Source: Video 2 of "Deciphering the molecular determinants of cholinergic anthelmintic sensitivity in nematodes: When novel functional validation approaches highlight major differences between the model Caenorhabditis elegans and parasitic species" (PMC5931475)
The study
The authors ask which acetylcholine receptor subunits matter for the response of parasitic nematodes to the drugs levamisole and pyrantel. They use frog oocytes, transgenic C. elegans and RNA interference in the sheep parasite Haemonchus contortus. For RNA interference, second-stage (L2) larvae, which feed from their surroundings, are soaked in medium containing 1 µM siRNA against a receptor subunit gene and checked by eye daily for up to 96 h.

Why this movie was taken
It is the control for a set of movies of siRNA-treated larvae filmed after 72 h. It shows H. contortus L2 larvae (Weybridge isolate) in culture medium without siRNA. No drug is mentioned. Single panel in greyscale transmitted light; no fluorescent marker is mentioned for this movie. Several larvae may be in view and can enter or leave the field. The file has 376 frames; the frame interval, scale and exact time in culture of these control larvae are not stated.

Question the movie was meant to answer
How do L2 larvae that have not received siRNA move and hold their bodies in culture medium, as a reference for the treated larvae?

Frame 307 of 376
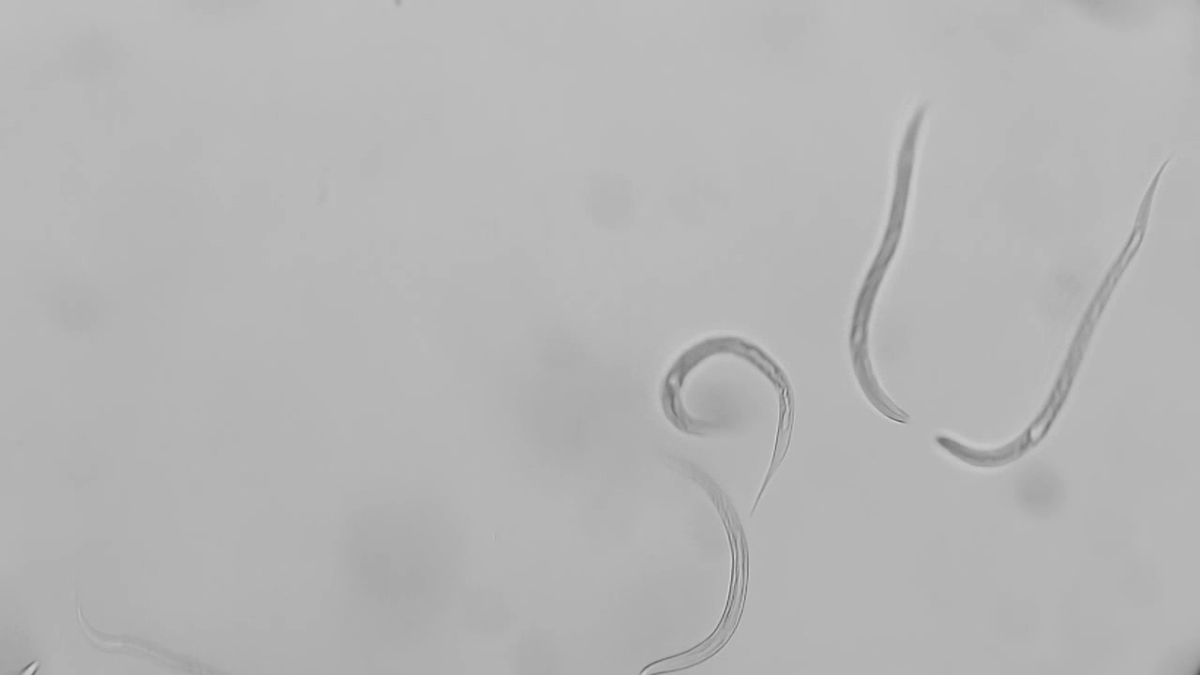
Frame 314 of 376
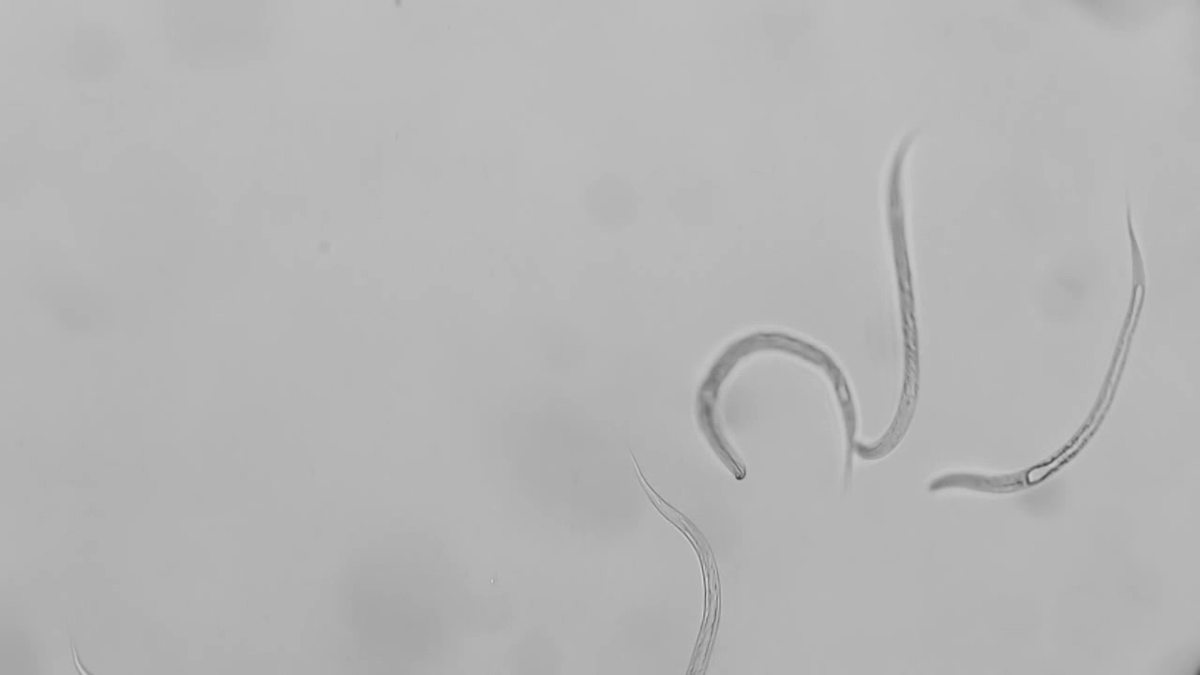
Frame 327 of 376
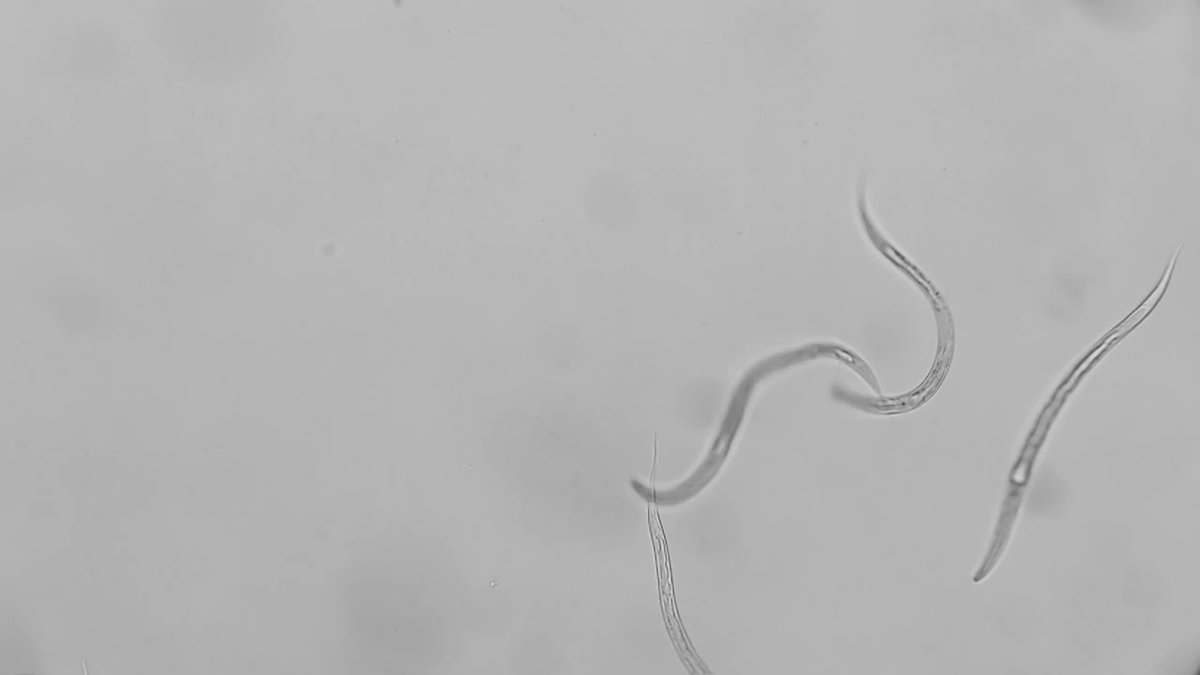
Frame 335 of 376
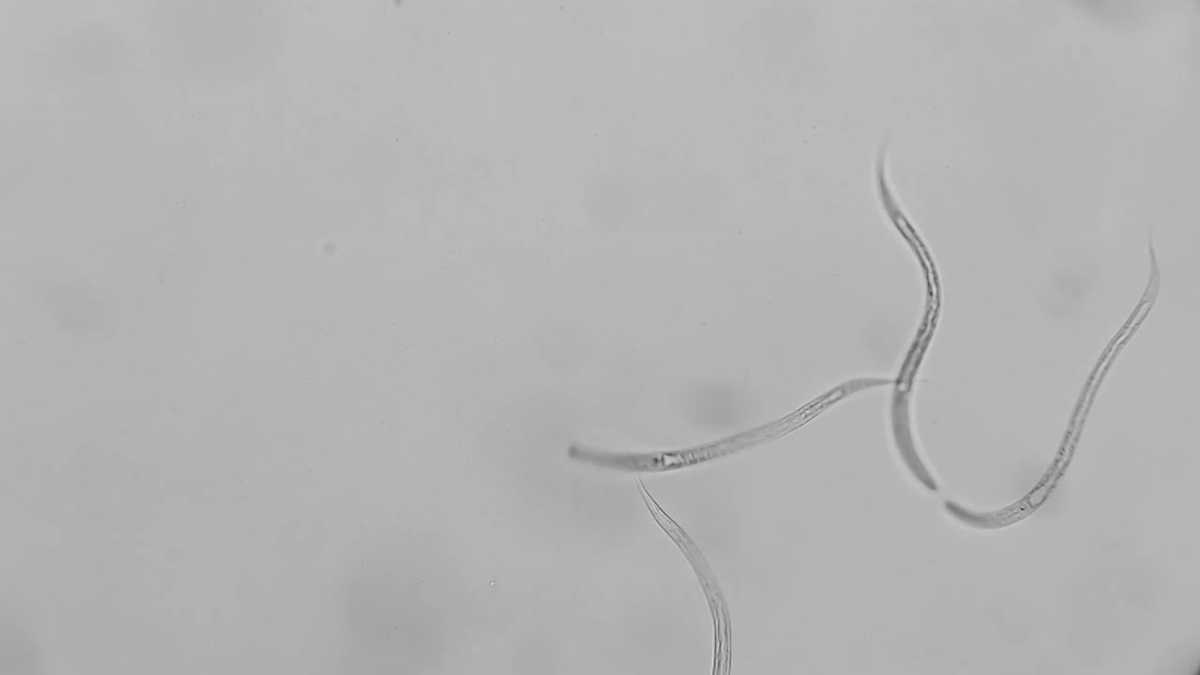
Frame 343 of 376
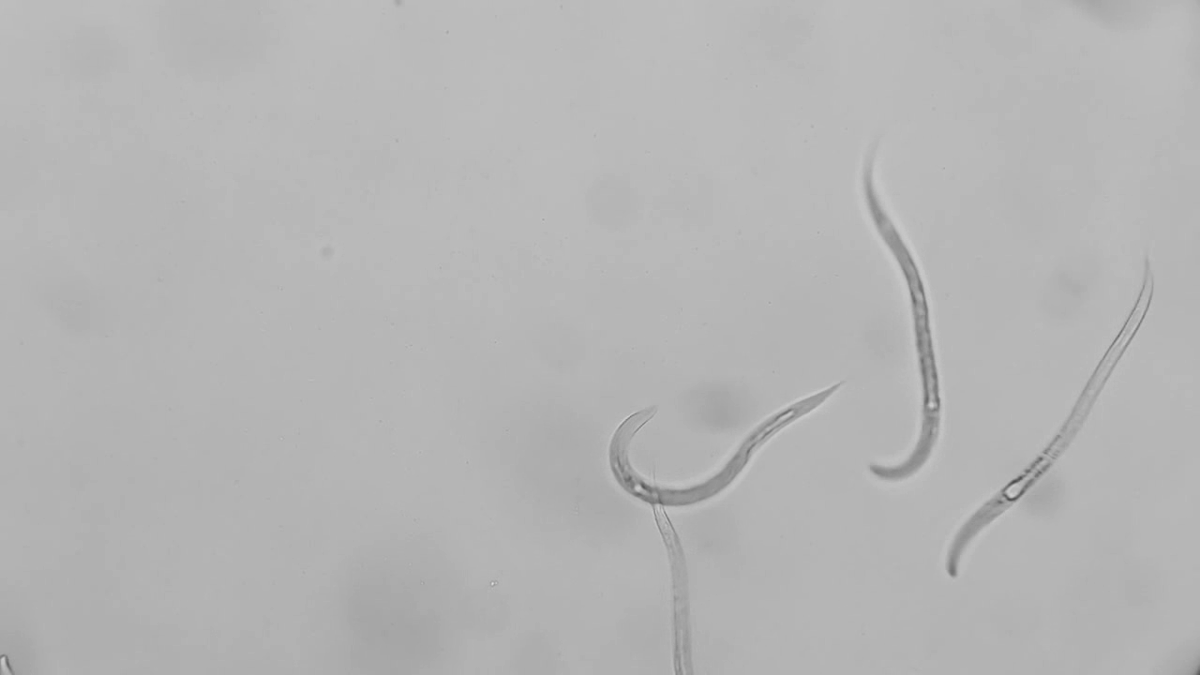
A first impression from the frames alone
Two neighbouring larvae seem to keep a fixed phase relation, with heads converging once per cycle. Seen: the edge larva holds a J toward its neighbour at about 307, 333-335 and 358-365, and is nearly straight or turned the other way at 322-327 and 343-349. The upright larva's front curves toward the edge larva at 307, 333-335 and 358-365, and away from it at about 314-327 and 343-349. So both repeat about every 25-28 frames and their heads converge on three successive cycles, although the notes call the larvae unsynchronised. Their bends are mirror images, which makes collision more likely. Steric synchrony described for crowded C. elegans favours bending together in the same direction, so it would not easily explain this. Inference: fluid or touch coupling is possible, but two animals with similar periods would also appear locked over so few cycles.

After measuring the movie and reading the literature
Neighbouring worm larvae nod together, possibly by chance
In one pair of neighbouring parasite larvae the heads swing toward each other on four beats in a row, but so few beats in a single pair cannot show that one larva influences the other.

Nematodes swim by swinging the head from side to side and passing the bend backward. Near the end of this control movie two larvae lie side by side, heads on the same side, and swing together and apart in step. Does one larva's beat influence the other's? The tests that would decide it, many beats at several spacings with and without contact, cannot be run on this movie.

The pattern is real in this one pair. I fitted body midlines in every frame and measured head bend against each larva's own body, so panning does not matter. No frames repeat. The edge larva beats about every 26.3 frames and the upright one every 26.0. Their heads converge on 4 of 4 beats, two traced and two read partly by eye. The phase difference drifts by only 0.04 cycle over frames 293-360, with mirror-image bends.

Chance remains the likeliest cause, but my controls are divided. Among 10 time-shifted pairs, 2 matched or beat the real pair's phase-locking of 0.83 at their best shift, and one of these did so at most shifts. Both had partly shared the screen, however. Of the 6 pairs never on screen together, none reached 0.83; the best was 0.81. Simulated independent beats stay this steady in 7-37% of pairs, or 3-14% if near-antiphase is also required. Because this pair was picked for looking steady, those odds do not exclude chance. The measure is not blind: a simultaneous distant pair drifted by a third of a cycle.

Contact is the main rival. The upright head turns back at or just after three meetings, and C. elegans head bending is phase-shifted by brief muscle inhibition. But the heads had a clear gap at the first convergence, every swing ends in a reversal, and a third larva's tail also lies beside the upright head at 312-314. That third larva kept no steady phase with either neighbour, though its trace is weak. Fluid coupling is untested.

The paper uses the movie only as a control for coordinated movement, and its larval figures plot bulk migration. The other four movies gave no measured comparison. My searches found no report of this pattern in parasitic larvae; the C. elegans gait-synchrony work I recall was not retrieved.

So the steady antiphase is seen, in one pair over four beats; its cause is not. I score it low. Settling it needs many untreated pairs filmed for tens of beats, testing whether the phase relation returns after each disturbance.

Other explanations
(1) Contact or near-contact resets the beat when heads meet; about 23%, untested. For: the upright head starts to reverse at or just after each of three meetings (310-312, 338-341, 366-368), and C. elegans bending is phase-shifted by brief head-muscle inhibition (opened). Against: 1 of 4 convergences had a clear gap and the head still reversed (286-288); every swing ends in a reversal; at 312-314 the upright head is also beside the third larva's tail, which could be the object touched.
(2) Fluid coupling at a distance; about 12%, untested. For: the relation exists before any overlap, and no never-co-present pair matched it. Against: no flow data; of 3 other simultaneous pairs measured none is as steady: edge-third 0.29, upright-third 0.21, distant A-B 0.55. The third larva's trace is weak and gave only one interval (51 frames), so its two pairs count for little.
(3) Imaging artefact (panning, repeated frames, tracking); about 5%. Against: no duplicate frames, body-referenced angle, pattern visible by eye.

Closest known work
Nearest paper opened: PMC8560089, in which C. elegans head bending shifts phase after brief optogenetic muscle inhibition. Same: a resettable head-bend rhythm. Differs: single animals, no neighbours. Left as new: only a four-beat antiphase relation in one pair of H. contortus L2, cause untested. Found in searches, not opened: PMC2729753 (automated thrashing frequency), PMC6963834 (in-phase and antiphase side-by-side foils), PMC7616080 (antiphase flagella). From memory only: gait synchronisation of crowded C. elegans by steric contact; my searches did not return it, so it was not checked.

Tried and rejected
A first tracker lost the edge larva at contact; a slow version returned nothing. Tracks of larvae C, D, F and G were too poor to use, so the close pair C/D could not serve as a contact control. Simultaneous distant pair A-B: 0.55 with -0.35 cycle drift, so the measure does detect drift. L and the edge larva share too few frames for a simultaneous test. Withdrawn from my first version: that the best-matching time-shifted pairs could not have influenced each other; they were partly on screen together.

